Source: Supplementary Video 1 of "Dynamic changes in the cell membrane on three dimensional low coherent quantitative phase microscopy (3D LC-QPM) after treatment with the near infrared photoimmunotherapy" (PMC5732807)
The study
The authors treat cultured cells with near-infrared photoimmunotherapy (NIR-PIT), in which an antibody carrying the photoabsorber IR700 binds the cell surface and is activated by near-infrared light, and image cell shape in 3D.

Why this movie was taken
It shows a side view of a living HER2-expressing 3T3/Her fibroblast, an elongated, flat cell type, on a coated glass slide. Cells were incubated for 6 h with trastuzumab-IR700 (10 µg/mL), then exposed to 700-950 nm light, for 48 s if this is Video 1 (64 or 76 s in the other two). Imaging is label-free reflection interference microscopy, rendered in 3D; green is a display colour, not a fluorescent marker. Single panel, 50 frames. No clock is printed and the frame interval is not given; the white scale bar has no stated length.

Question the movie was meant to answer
Does the cell's shape or size change with NIR-PIT, and if so how, where and when?

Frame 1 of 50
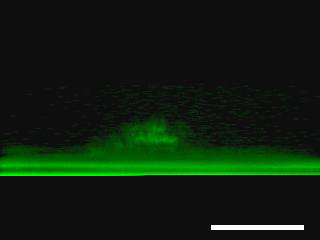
The cell is an adherent 3T3/Her fibroblast seen from the side, still spread on the glass and apparently intact. It rises into one low central hump with a long, shallow shoulder on one side, the profile expected where a nucleus and the organelles around it lift the membrane above thin lamellae. The brighter patches inside the hump are reflecting structures, possibly nuclear or organelle boundaries, but without a label I can't assign them. The intense layers at the base are mostly reflection from the glass, so they hide the thinnest cell margins and say little about adhesion.

Such a fibroblast normally stays flat because integrin adhesions and cortical actin hold it spread, while its membrane and ion pumps keep water entry balanced. Here HER2 on its surface should carry trastuzumab-IR700, some of it probably internalised during the 6 h incubation. In other work, near-infrared light changes IR700's chemistry, making the antibody-antigen complex aggregate and stress the membrane; reactive oxygen may add to the damage. Water then enters, and cells swell, bleb and die by necrosis.

The movie tests whether this light dose breaks that balance. If it does, the hump should rise and round up. The frame shows no obvious bleb or ballooning, so I take it as the baseline, although nothing marks when the light was given.

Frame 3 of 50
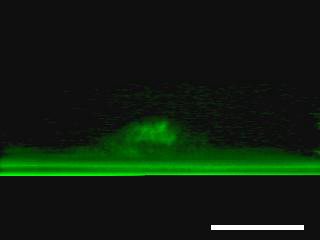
The fibroblast is still holding its spread, low shape, so there is no sign yet that its membrane has lost control of water entry. The hump peaks at about the same height as before and still slopes down through its shallow shoulder onto the glass. Swelling from NIR-PIT damage should have lifted and rounded this profile.

Inside the hump, the strongest reflections have gone from a flat layer with diffuse signal above it to a more compact, brighter cluster. Organelles or the nuclear surface may have shifted, as they do in living cells, but a small change in membrane tilt or focus would alter interference in the same way, so I wouldn't read it as injury.

A small round body showed briefly at the foot of the shoulder and is now gone. It could be a short-lived bleb or a drifting vesicle, and one fleeting appearance is too little to call blebbing. Either the light has not been given yet, or its damage has not yet reached cell shape.

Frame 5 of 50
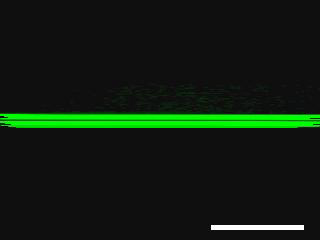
The fibroblast cannot be read across this interval. All signal vanishes at frame 4, and at frame 5 flat, saturated bands cross the whole field at about the height where the hump used to peak. A cell could not spread or lyse into perfectly straight layers like these, so I take this as the glass reflection displaced or light flooding the detector, and not as collapse or detachment.

The near-infrared exposure is the likeliest cause. The companion movies, taken with the other light doses, lose their cells the same way for three frames early in the recording. In an earlier study with this kind of microscope, the treatment light was given by taking a filter out of the imaging lamp [PMC5354669], which could upset the interference. A refocus or stage shift can't be fully excluded. During exposure, IR700 on HER2 would be losing its water-soluble side groups, a reaction known from other work, leaving the antibody complexes more hydrophobic and prone to aggregate in place. Water can start to enter as soon as the membrane leaks, so the next clear view of the hump, compared with its earlier low profile, will be the real test.

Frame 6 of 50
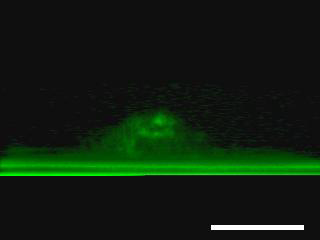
The fibroblast is still attached and spread, but it has probably begun to swell. Its crown now stands about an eighth higher above the glass than in frames 1-3, and the hump is broader near its top. The glass layers have not moved, so focus drift can't explain the rise. The straight bands at frame 5 were optical, and the cell changed shape while it was hidden.

If the near-infrared light was on then, the trastuzumab-IR700 complexes on HER2 have probably changed chemically, and the membrane is already letting in ions and water faster than pumps can compensate. In other work on HER2-expressing 3T3 cells, swelling began shortly after light and was prevented by osmotically active dextran outside the cell [PMC5354669]. Contraction of the cortex could also lift the crown. The margins stay thin and no bleb is obvious, so adhesions and the membrane's attachment to cortical actin probably still hold.

Inside the hump, a bright spot now sits near the apex above a flatter reflecting layer. Organelles or the nuclear surface may have been carried upward with the crown, but interference alone could rearrange these reflections.

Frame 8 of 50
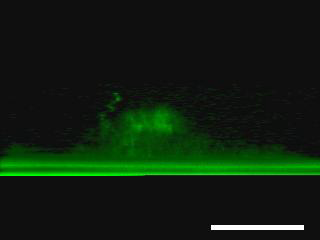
The fibroblast is probably losing its volume balance, with its central body swelling first. Its crown gains nearly another tenth in height over two frames, to about a fifth above where it started, and goes from a narrow peak to a broader, blunter dome with steeper flanks. This is what early water entry would look like if adhesions still hold the margins, which remain spread. If the light came just before frame 6, membrane stressed by aggregating antibody-HER2 complexes is probably leaking ions, with water following. Contraction of the actin cortex could also round the crown, and this view can't measure volume.

A zigzag reflection has appeared in the medium beside the hump, first isolated, then trailing down to the shoulder. It is probably a small body that drifts while successive depths are recorded, since a still membrane should not look jagged. Jagged specks had already entered the edge of the field at frame 3, before the blank frames, so such bodies need not come from an injured membrane; a small bleb or shed vesicle remains possible.

The apical spot and layer inside the hump have given way to broader, diffuse patches, consistent with shifting organelles or a changed membrane tilt.

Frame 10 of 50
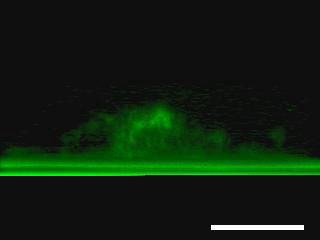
The fibroblast now appears to be losing control of its surface at the flanks, where its membrane is probably lifting into blebs. On the shallow shoulder beside the hump, a faint arched outline rose over a darker space and then grew higher and clearer over two successive frames. On the opposite flank a rounded bulge has formed. The far, thin margin bulged slightly at frame 9, and a separate patch now stands above that same spot.

A reflecting rim around a dim interior fits membrane pulled off the actin cortex and filled with watery, organelle-poor fluid. If IR700 has been activated, damaged membrane would let in ions and water, and the pressure would push out where the cortex holds the membrane weakly. Contraction of the cortex alone could also drive blebs. The patch's start at the margin favours a bleb or a vesicle budding there over debris.

The central hump is still gaining a little height and its upper part has not narrowed, so swelling of the body continues while the flanks bleb. Its brightest reflection is peaked again, probably from a changed membrane tilt or organelle position. The zigzag reflection has faded, consistent with something drifting away.

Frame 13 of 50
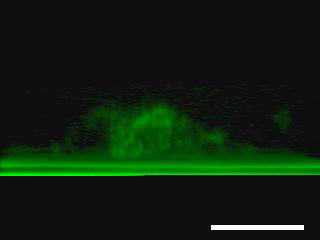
The fibroblast's membrane is still lifting on the shoulder flank, so the bleb suggested at frame 10 now looks like a sustained swelling. Its arched rim has climbed over successive frames almost to the height of the hump, and the dark space beneath has grown taller. Steady growth favours water entering through a leaky membrane; in ordinary contractile blebbing, expansion typically lasts only 10-30 s before actin regrows and pulls the bleb back over a minute or two [PMC4632591]. Without a frame interval, that cause is still inferred.

Above the opposite margin, the isolated patch has risen steadily from the spot where the margin first bulged. It could be the cap of another large bleb, since steep side walls send little light back to the detector, or a released vesicle; drifting debris seems less likely. A new small bump has appeared on the shoulder-side margin, just beyond the arch's foot.

The central hump has gained little height, but its upper part keeps broadening, so the swelling includes the body and is only strongest at the flanks. Inside it, the bright apical cluster has become an arch over a dim rounded region, possibly the nucleus, though interference could produce this too. The bulge beside the hump persists without clear growth.

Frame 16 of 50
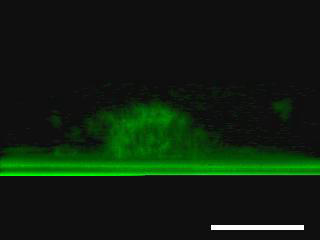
The fibroblast is still blebbing at its margins, while its central body rounds without getting taller. Above the opposite margin, the isolated patch keeps rising more slowly, with almost no sideways drift. That favours the cap of a bleb anchored below over loose debris, though its walls remain unseen.

On the shoulder side, a second patch lifts from the small bump beyond the arch's foot and now stands clear above it, repeating the sequence at the opposite margin. It therefore probably belongs to a separate bleb or budding vesicle, and not to the arch. The arched bleb has stopped growing: its rim breaks into patches and its roof starts to drop. Partial retraction, leakage of its fluid or a rupture could each do this, and no escaping material is visible.

The crown has broadened over successive frames at nearly constant height, perhaps from water entry or cortical contraction. Inside, the arch over the dim region has blurred into granular signal, so the nucleus suggested at frame 13 is less secure; organelles may be redistributing, or interference changing. The small bulge on the other flank has faded into the slope, which could be retraction or simply a tilted surface.

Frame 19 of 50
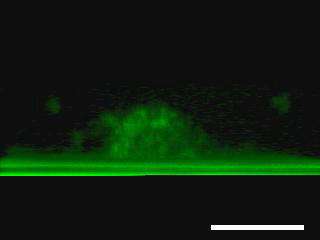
The fibroblast is probably still inflating blebs over both margins, but its central body has stopped swelling and begun to sink slightly. The patch on the shoulder side climbs to about crown height, quickly at first and then more slowly, while the patch over the opposite margin gains less than half as much. Both move almost straight up. Slowing would fit blebs whose pressure is being balanced by stretched membrane, with the older one nearer its limit. Their side walls are still unseen, so detached vesicles remain possible.

Closer to the hump, the arched bleb still encloses a dark space, but its roof has dropped further and now stands more than a quarter lower above the thin margin than at frame 13. It has partly deflated without closing. A regrowing cortex could be drawing it in, or its fluid could be leaking out or being redistributed.

The crown loses about 2% of its height at the same time, too little to prove a volume loss. Together, the two changes hint that pressure inside the cell has stopped rising or begun to fall, with membrane rupture, repair or a new osmotic balance all possible. The shifting bright grains inside can't be distinguished from interference changes.

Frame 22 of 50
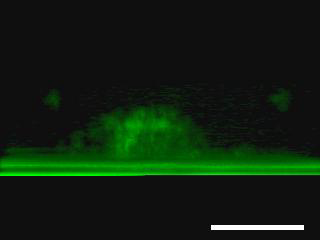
The fibroblast's central body keeps subsiding slightly, while its peripheral blebs are probably close to their limit. The crown flattens and loses about another 3% of its height, and the bright layer beneath it sinks too, while the glass layers stay still. Sinking of both surface and contents suggests that the body has lost some of its height for real, perhaps because fluid is leaving a ruptured or repaired cell, or moving into the margins. It remains about a fifth taller than before frame 4.

The patches over the two margins still creep upward by similar small amounts, opposite to the crown. Continued slow rise fits water still entering against stretched membrane, but no wall connects either patch to the cell, so released vesicles remain possible.

Beside the hump, the dark space under the arch shrinks and fills with diffuse signal without the arch rising. Cytoplasm and organelles may be flowing into this bleb, or a regrowing cortex may be drawing it in. Either would make it less purely watery than I proposed at frame 10. Reflections inside the hump again arch over a dimmer region, lending some support to the nucleus suggested at frame 13, though interference could still produce this.

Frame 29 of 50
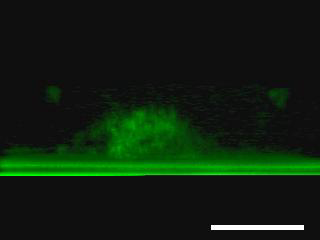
The fibroblast has probably reached a slow phase: its central body holds its slightly lowered height, and the bleb beside it persists without further growth. This bleb's arched rim, briefly traceable from the hump down to the margin, still covers a dark pocket. The filling I described at frame 22 was therefore not lasting, which weakens the idea that cytoplasm flowed in. A watery bleb with a weakened cortex fits better, though it has already lost height since frame 13 and interference can hide its contents.

The patch over the shoulder margin still creeps upward, so water entry may be continuing there. The opposite patch has become flat-topped and barely rises; it may be cut off at the edge of the imaged depth, so its slowing no longer shows that stretched membrane has balanced the pressure. Neither patch has a visible wall joining it to the cell.

The end of the crown's sinking suggests that pressure and membrane tension have come into balance, either because the membrane resealed or because a leaky membrane no longer holds an osmotic difference. Inside the hump, the arch has broken into grains. Organelles may be dispersing, but the nuclear outline is less secure.

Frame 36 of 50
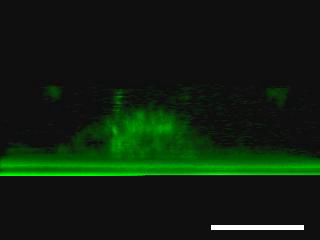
The fibroblast's overall form is nearly steady: the crown keeps its height, the margins stay spread, and the arched bleb beside the hump still covers its dark pocket. A lasting stall in the central body could mean that its cortex and adhesions resist further water entry. It could equally mean that the membrane has ruptured, so that no osmotic difference remains to drive water in. Cell shape alone can't tell these apart, and sideways swelling could be missed here.

The patch over the shoulder margin now looks flat-topped too, probably because it has reached the limit of the imaged depth. Its lower edge still rises slowly, so this bleb or vesicle is probably still moving upward, while the opposite patch's lower edge has nearly stopped.

Inside the hump, a flat reflecting layer brightens over a dimmer region and persists, so it is more than flicker. A nuclear or organelle surface may have settled there, but altered interference remains possible.

A faint striped column drifts through the medium toward the hump, and a brighter one appears above its shoulder-side edge. Both are probably small bodies moving during depth recording. Shed vesicles or debris could do this, and no release from the membrane is visible.

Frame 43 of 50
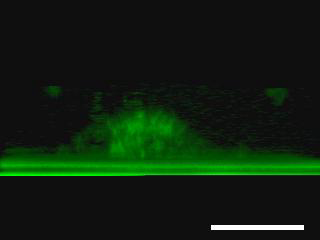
The fibroblast's central body remains stalled, but its shoulder margin probably still has a slowly inflating bleb. The patch there thins from below: its lower edge rises slightly while its top stays cut off at the depth limit, as a still-climbing surface would. The opposite patch barely changes, and with no visible wall under either, a floating vesicle remains possible.

The crown keeps its height and the arched bleb still covers its dark pocket, so any continuing water entry remains local. The cortex and adhesions may be restraining the rest of the cell, or a leaky membrane may no longer build pressure. The low bump on the opposite thin margin is clearer than before. A slight rise was already there around frames 17-24, so it is more likely a persistent or recurring fold or small bleb than a new one.

The striped column moves outward from the hump's edge over the arched bleb and fades, behaviour that suggests a mobile body more than a fixed protrusion. The flat internal layer persists while grains brighten below it, perhaps redistributing organelles, or altered interference.

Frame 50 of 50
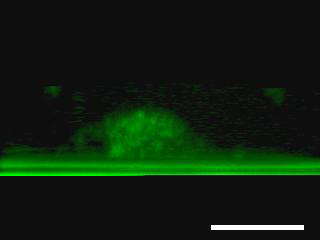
The fibroblast ends the movie blebbed but still attached, with its central body and peripheral blebs stalled. The crown looks smoother, but its height and flanks stay the same over these frames. It remains about a fifth taller than before frame 4 and a little below its height at frames 14-15.

The arched bleb still surrounds its dark pocket, lower than at its peak but not drawn in any further, which suggests watery content and a cortex that has not fully retracted it. Neither marginal patch moves appreciably, so the slow inflation I inferred at frame 43 has stopped or is too slow to see. The tiny rise on the opposite thin margin persists without growing, so it is probably a real membrane protrusion. Striped columns pass through the medium again, including one beside the opposite patch at frame 44; they are probably drifting bodies.

Inside, the flat layer gives way to more evenly scattered grains, which weakens the idea of a settled nuclear surface; organelle mixing or altered interference fits. No burst or collapse is visible. If frames 4-5 were the light, the cell swelled by the next readable frame, blebbed a few frames later, and then partly subsided. Such a stall could follow limited injury or a rupture that released the pressure, so survival can't be judged.

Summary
A 3T3/Her fibroblast stays flat because adhesions and cortical actin hold it spread and its ion pumps limit water entry. In other work, light-activated IR700 conjugates damage the membrane, so water enters and cells swell, bleb and rupture [PMC5354669]. No clock is shown, so times are frame numbers.

The cell kept a low, peaked hump in frames 1-3. Frames 4-5 lost it, probably because of the exposure. At frame 6 its crown already stood about an eighth higher, and it rose and broadened to about a quarter above baseline at frames 14-15. A probable bleb lifted on the shoulder in frames 9-14. Small bumps on both thin margins (frame 9 on one side, frame 13 on the other) gave rise to patches that climbed almost straight up until the depth limit cut them off. From about frame 15 the shoulder bleb lost more than a quarter of its height, and the crown sank about 5% by frame 22. The cell then held nearly steady to frame 50, still about a fifth taller than at the start, with no visible burst or detachment.

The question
Largely answered for shape; size only in part. The fibroblast changes from a narrow hump to a taller, blunter dome. Central swelling comes first, by the first readable frame after the blank; blebs follow on the shoulder, opposite flank and both margins; partial subsidence follows at frames 15-22. One side profile cannot give volume, and contraction could also round the cell. The light is unmarked, but companion movies of cells at the other doses lose signal for three frames in the same way, and both cells rise across that gap. This makes frames 4-5 a strong candidate for the exposure. The authors' legend for the 48 s cell says it swelled, blebbed and ruptured. The first two steps are visible here, whereas rupture is not; the subsidence is only a candidate sign of it. The companion cells were also treated, so cause is supported by timing, without an unexposed or antibody-free control among these movies.

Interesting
1. The shoulder bleb rises, partly deflates (frames 14-19), then persists to frame 50. Cortical actin may fail to draw it in fully, or its fluid may leak through torn membrane. Moderate confidence in the course, low in the cause. Test: image labelled actin and a membrane dye, with and without blebbistatin or osmotic balancing.

2. The crown and shoulder bleb sink together (frames 15-22) while both marginal patches keep climbing. A rupture could release pressure in the body, or fluid could move outward. The later stall would then reflect a lost osmotic difference as easily as repair or restraint by adhesions. Moderate confidence in the sinking, which is small, and low in the explanation. Test: measure volume with a retained cytoplasmic dye and a DNA dye that enters only ruptured cells, and ask whether dye exchange starts as the crown falls.

3. The brightest layer inside the hump rises with the crown (frames 3-16), sinks after it (frames 16-29) and becomes more granular. Swelling may lift and disperse organelles, but altered interference could look similar. Low confidence. Test: label nucleus, mitochondria and lysosomes during the same imaging, with a light-only control.

